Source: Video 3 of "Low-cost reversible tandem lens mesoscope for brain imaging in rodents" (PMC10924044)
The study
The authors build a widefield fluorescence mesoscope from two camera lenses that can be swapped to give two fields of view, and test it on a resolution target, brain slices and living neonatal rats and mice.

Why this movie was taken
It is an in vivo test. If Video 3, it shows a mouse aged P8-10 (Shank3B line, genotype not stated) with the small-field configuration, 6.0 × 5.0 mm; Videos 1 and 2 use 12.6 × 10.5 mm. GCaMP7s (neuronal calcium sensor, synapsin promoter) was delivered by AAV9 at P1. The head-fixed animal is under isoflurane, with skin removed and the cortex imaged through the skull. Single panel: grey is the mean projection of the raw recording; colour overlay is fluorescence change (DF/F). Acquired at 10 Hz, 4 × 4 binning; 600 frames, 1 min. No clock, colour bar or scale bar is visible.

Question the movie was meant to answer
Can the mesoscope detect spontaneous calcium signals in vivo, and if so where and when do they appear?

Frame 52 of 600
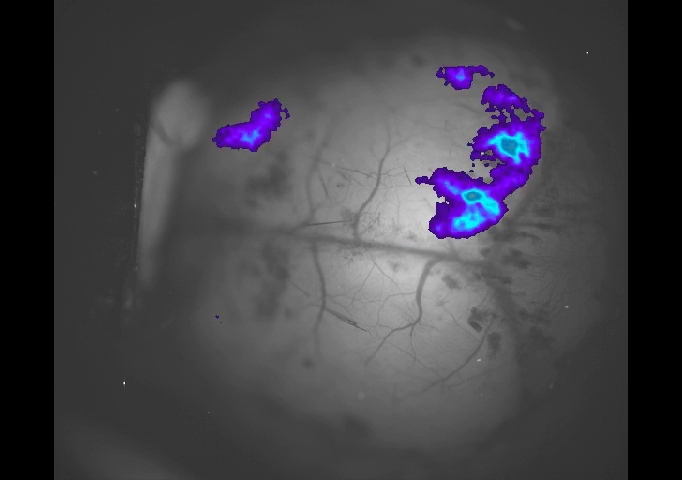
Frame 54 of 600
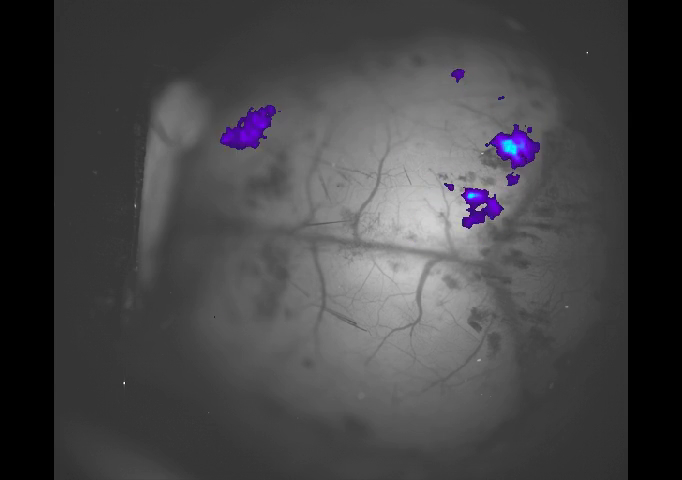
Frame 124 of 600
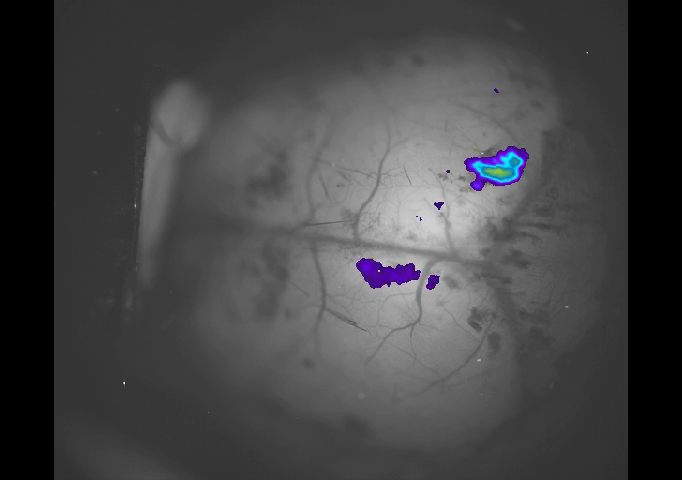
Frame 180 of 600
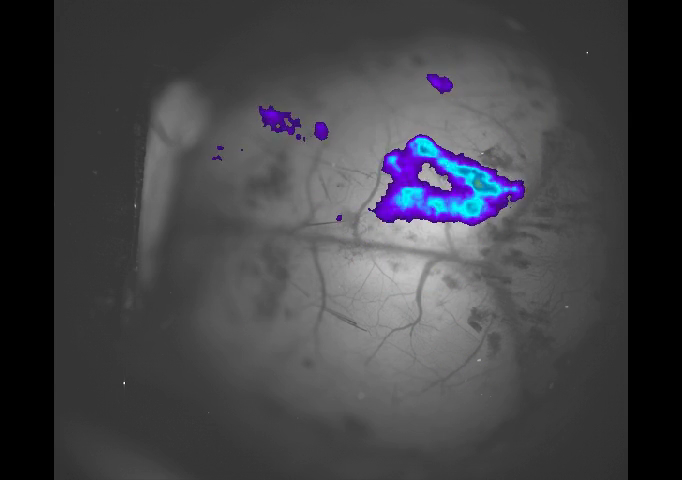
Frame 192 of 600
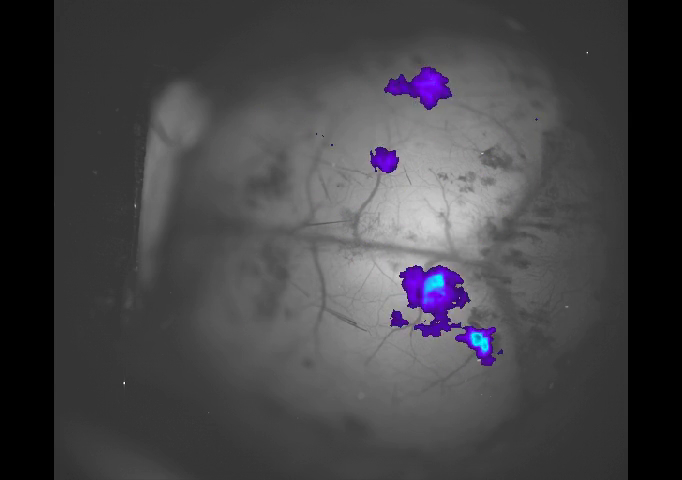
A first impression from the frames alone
One posterolateral site and the ridge around it seem to fire in alternation: a focal mode and an arc mode that avoid each other. Seen: nearly the same small patch is the intense isolated focus in frames 145 and 161, appears again in 333, peaks in 338 and lingers in 349. It is also the hole left open when the ridge and far-lateral cortex burst around it (390-404). The arc is already building around it in 380-386, and the opening band (52) curves past it, overlapping only its edge. When the site peaks (338), medial and far-lateral cortex are active but most of the later ridge is quiet. The notes treat the two silent cores as event-specific; comparing sites suggests that this one is a fixed, complementary pair. Refractoriness could explain 390-404, about 4-5 s after its own burst. It explains frame 52 less well, because no earlier burst there was noted. Inference: mutual surround inhibition, two input channels (for example two sensory pathways or retinotopic sectors), or a visual area bordered by areas of another modality. I know of no description of this pairing, but I cannot claim there is none.

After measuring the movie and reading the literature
Cortical site and its surround do not alternate
In one minute from one anaesthetised baby mouse, a small patch of cortex that sometimes fires alone also lights up in both of the two arc-shaped bursts around it, fully in one and weakly in the other, so the two do not strictly take turns.

Tests that cannot be run come first: no raw fluorescence, longer recording, sensory mapping or inhibition block is available, so the cause of any sparing is untested. Everything below concerns one minute from one mouse.

The first reader saw a compact posterolateral patch fire alone, then appear as a dark hole while surrounding cortex burst, and proposed a pair that avoid each other. The patch is real; strict avoidance is not.

The film is Fig. 7's recording, Video 2. The patch's two solo bursts, near 15 and 34 s, share about half their core area, and in frame 390 the hole contains 84% of that shared core.

Yet the patch lights up in 2 of 2 arc bursts. Frame 52 is the tail of the first. At frame 50 the arc runs over the patch: 85% of the core is active, as strongly as the ridge and nearby rings. In the second, larger burst the patch stays dark to frame 389, then lights for a few frames (74% covered at 391), far more weakly than its surroundings. Over the minute they share 11 frames; chance gives 5.5.

Evidence on the other side: 4 of 6 ridge bouts do not include the patch, and 2 of 4 patch bouts barely include the ridge. Many random shifts also give no overlap, so weak avoidance cannot be excluded. Independence is the plain reading.

The paper plots continuous traces for both places in Fig. 7a. Their printed numbers seem permuted: trace 4 follows ROI 1 in the other hemisphere and not ROI 4; trace 1 follows the ridge best; trace 3 scores highest on the patch, though it also fits other boxes. Read that way, the patch rises with the ridge in both arc bursts, to roughly 35-55% of its solo bursts, and the ridge has a modest peak in the second solo burst. The reader named this as refuting. Scattered light may add to the patch's rise at 39 s.

What survives is one trough at 39 s. The patch had burst about 3-5 s before, and it was also absent from a ridge bout 1-2 s after its first solo burst, so reduced excitability is the leading inference. It is not secure: the patch is also absent from ridge bouts with no recent patch burst, and the file begins only 5 s before frame 50. A different input territory is a close rival. Depression after spontaneous activity is reported in preterm infants (PMC13449929).

In the second mouse field, 5 of 6 focal bouts overlap a large-region bout, above chance. The rat film was not tested.

Conclusion: variable, graded recruitment of neighbouring territories, ordinary for developing cortex. The by-product is the probable mislabelling in Fig. 7a.

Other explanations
Mutual surround inhibition / fixed exclusive pair (about 8%): for, the trough at 388-404, 4 of 6 ridge bouts without the site, ridge near-silent in 2 of 2 solo bursts; against, frame 50, overlap at chance level, coincident published peaks. The blockade test was not possible.
Different input channels or area borders (about 35% for the trough): for, the hole coincides with the focal core, and ridge bouts without the site occur even with no recent site burst; against nothing decisive, no stimulus mapping.
Display / baseline effect (contributor, about 25%; not sole cause): 5% floor, and a 200-frame moving F0 if the video used it (the paper does not say which) would deepen the hole; but the mean-F0 trace is also smaller there than in the solo bursts.
Skull opacity (under 5%): the same pixels reach the top of the scale at 148 and 339.
Isoflurane burst-suppression with local asynchrony: possible context, not separable.

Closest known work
PMC10924044 (source, opened): plots both sites and shows the hole; claims no pairing. What is left as new is only the probable trace mislabelling in Fig. 7a.
PMC13449929 (opened, passages): nearest to the refractory inference; preterm human cortex is less excitable when recently spontaneously active. Different species and method.
PMC11109213 (opened, passages): ferret cortex before eye opening, local excitation with lateral suppression shapes modular activity; nearest to the reader's mechanism, not demonstrated here.
PMC7835516 (opened, passages): isoflurane bursts in rats with shifting foci and local asynchrony.
PMC12160389 (opened, little relevant found): ferret visual cortex dynamics before eye opening.
PMC4861735 (search abstract only): retinal waves reach developing visual cortex.
My searches found no report of a focal/arc alternating pair.

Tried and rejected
Circular-shift avoidance test at four thresholds: no avoidance, low power. Ring test for sparing: absent at frame 50, present at 388-402. Bout-by-bout count: 2 of 6 and 2 of 4 shared. Search for other intense sites outside the big event (frames 381-415 excluded): only this one. Same test in SD002: co-activation. Hole tracking after frame 394 picked unrelated gaps and was dropped. The coverage measure does register the visible non-overlap in both solo bursts. Not possible here: unthresholded raw stacks, longer recordings, stimulus mapping, inhibition blockade.

